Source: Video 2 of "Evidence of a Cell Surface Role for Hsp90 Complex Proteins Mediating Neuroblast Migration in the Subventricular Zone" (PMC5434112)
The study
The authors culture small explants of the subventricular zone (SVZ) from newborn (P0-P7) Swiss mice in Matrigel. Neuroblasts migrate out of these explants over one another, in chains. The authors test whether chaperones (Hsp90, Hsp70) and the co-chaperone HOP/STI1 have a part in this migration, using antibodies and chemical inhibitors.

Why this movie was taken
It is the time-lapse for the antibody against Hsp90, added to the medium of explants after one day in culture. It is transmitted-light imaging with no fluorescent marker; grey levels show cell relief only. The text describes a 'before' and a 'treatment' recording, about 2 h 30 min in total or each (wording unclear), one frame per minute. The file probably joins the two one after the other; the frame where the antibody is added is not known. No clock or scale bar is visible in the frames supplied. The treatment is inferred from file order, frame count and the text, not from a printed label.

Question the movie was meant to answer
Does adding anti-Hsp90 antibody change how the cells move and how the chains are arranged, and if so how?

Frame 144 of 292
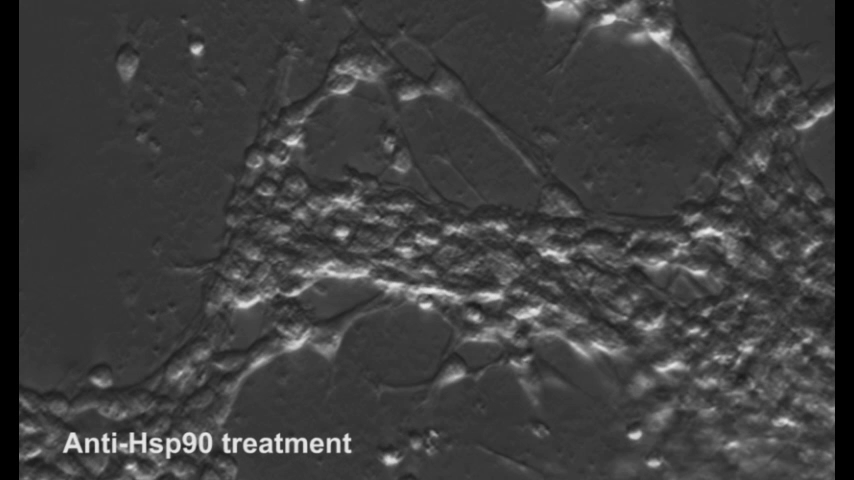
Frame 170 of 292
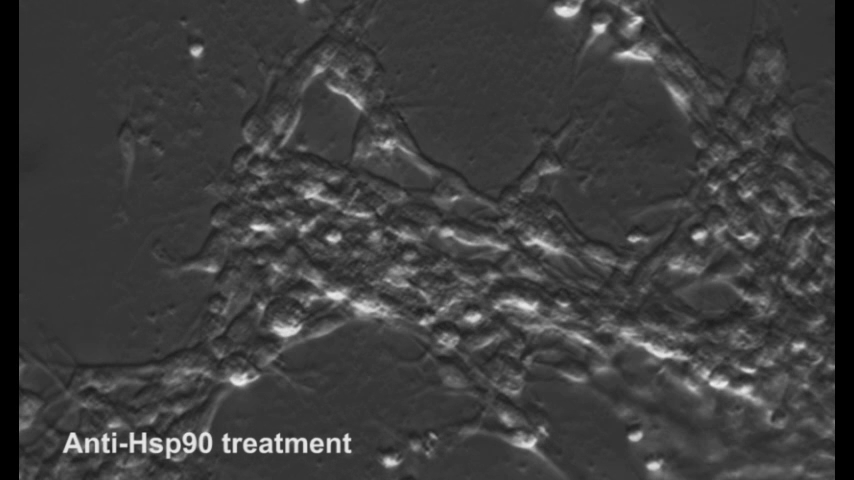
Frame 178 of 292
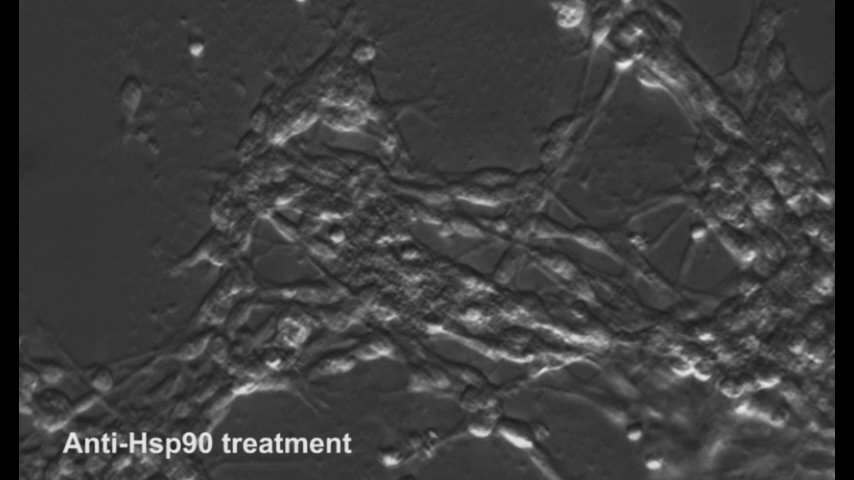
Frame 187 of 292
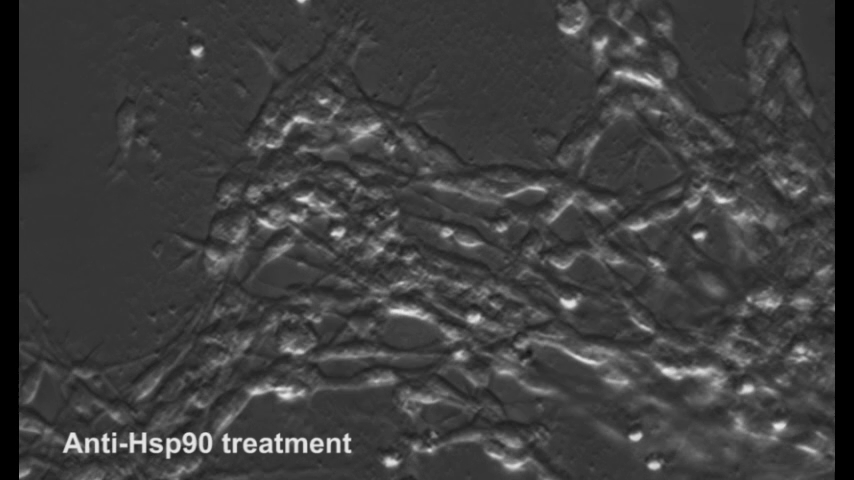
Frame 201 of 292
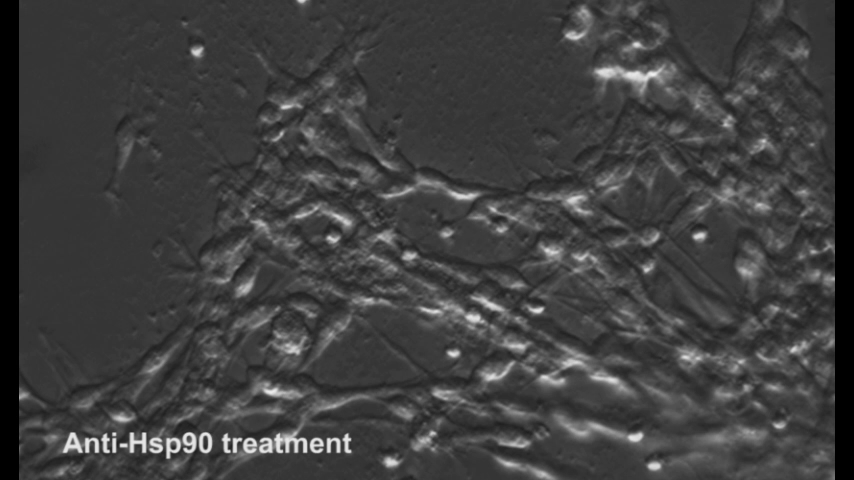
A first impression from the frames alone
A second chain fills and advances under anti-Hsp90 while the arch retreats. Seen: before antibody this site carries mainly a thin pointed spire, with a few somata near 117-142. After the label change it is slim with one visible soma (144-158), becomes a multicellular column by about 178-192, reaches the field edge and is still there at 292. The notes do not follow it. It means outward recruitment is not abolished everywhere and the inward drift is regional. Inference: cells leaving the arch or the thinning outlying chain may be rerouted into it. The repositioned field hides its tip, so final length is unknown.

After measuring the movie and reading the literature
One chain fills before joining the general retreat
In one movie, a side branch of a mouse brain explant kept filling with cells for about an hour after an antibody against the chaperone Hsp90 was added, then began to pull back like its neighbours.

Untested first: this is one column in one anti-Hsp90 movie, without an IgG or vehicle recording, a second field or a nuclear label. Antibody causation and the identity of the incoming cells cannot be settled.

What is seen is that the column fills. With the field jump at 143/144 corrected, the same patch is 0.04 occupied just before antibody and 0.22, 0.40 and 0.62 at frames 145-165, 175-190 and 200-215. Optical flow, which recovers imposed shifts, is outward at 166-185 (-1.12+-0.32 px/frame) and, less securely, at 186-205 (-0.76+-0.40). In the other five treated windows it is near zero or inward. The frames show somata moving up the column.

The first reader's account must be narrowed. Part of the filling occurred across the unfilmed splice. The spire already reached beyond the later field edge, and was lengthening, before antibody. The column does not persist unchanged: flow reverses (+1.10+-0.17, frames 263-291) and occupancy falls to 0.31. Inward drift is also not a regional antibody effect: the outlying chain moves inward in 7 of 7 treated windows, and the arch drifted the same way in 4 of 4 windows before antibody and 6 of 7 after. Arch area does fall under antibody, from 0.67 to 0.30, and the arch, chain and column lose a quarter of their eventual fall at 207, 253 and 269.

The likeliest source is local. Tracing flow back about 25 frames from 441 points at each of five times places 65-86% in the column itself, 10-31% in the mass below, and 2-6% in the outlying chain. At that span fewer than two thirds of points pass the forward-backward check. Against this reading, chain cells move into the mass while the column moves outward, so a slower two-step transfer is possible. Also, no comparable filling occurred in 143 control frames, so calling it ordinary traffic remains inference.

The source paper reports two-way movement in control and eventual collapse after antibody, but says movement was abolished; its Fig. 4I shows only a partial speed fall. The filling column is not described in the text or in Figs 2-4. Slice imaging elsewhere reports exploratory and mixed-direction movement in chains. One of three other movies shows a loosely similar filling lobe, under geldanamycin.

What remains new is small: in this field, outward loading of one branch persists for roughly an hour under anti-Hsp90 before it, too, reverses.

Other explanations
(a) Cells rerouted from the outlying chain: direct transfer within about 25 frames is small (2-6% backward; 2-4% of 98-138 chain points forward). But the chain moves inward at 166-205 while the column moves outward (+0.74, +0.65 versus -1.12, -0.76), and 26-46% of chain points enter the mass. A slower two-step route through the mass is therefore NOT excluded. My earlier argument that the chain stays full does not exclude it, as the chain can be refilled from outside the field. About 15%.
(b) Rerouting of arch cells: timing overlaps only partly and the windows are about 400 px apart; no cell followed. About 5%.
(c) Antibody-specific redirection or local resistance: not excluded, because this fill level is seen only after antibody; late draining speaks against lasting resistance. About 10%.
(d) Focus, repositioning or out-of-plane overlap as main cause: contributes to the 143/144 step; does not explain the rise from 0.22 to 0.62 with outward flow inside one recording. About 10%.
(e) Filling only by return from outside the field: only 0-4% of traced points came from the top edge, though seeds near the edge are weakly constrained. Below 5%.

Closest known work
Nearest, opened: PMC5434112 (source): same movie, bidirectional sliding in control, collapse after antibody; left as new is only that one column fills for about an hour under anti-Hsp90 before retreating. PMC2780296 (opened): in SVZ/RMS slices about one third of motile cells are exploratory and cells move in several directions in stable chains; no Hsp90, no explant branch. PMC4333314 (opened): cells in chains repeatedly make, break and re-make contacts; no Hsp90. PMC2914660 and PMC3164667 (abstracts only): anti-HSP90 4C5 impairs cancer cell invasion; no chains. Miyakoshi 2012 (not opened, known through the source discussion): similar chain retraction after 9-O-acetyl GD3 blockade.

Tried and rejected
Fixed texture threshold: black frame border contaminated the pre-antibody tip, so the kymograph was used and thresholds scaled to background. First three-region flow timed out; completed at half resolution, 289 pairs per region. Automatic arch tops too noisy. Dense-flow tracing is reliable only for short spans. Nuclei could not be counted. My earlier claims that rerouting from the chain was contradicted and that arch retreat begins under antibody at about 190 were withdrawn or narrowed after checks.

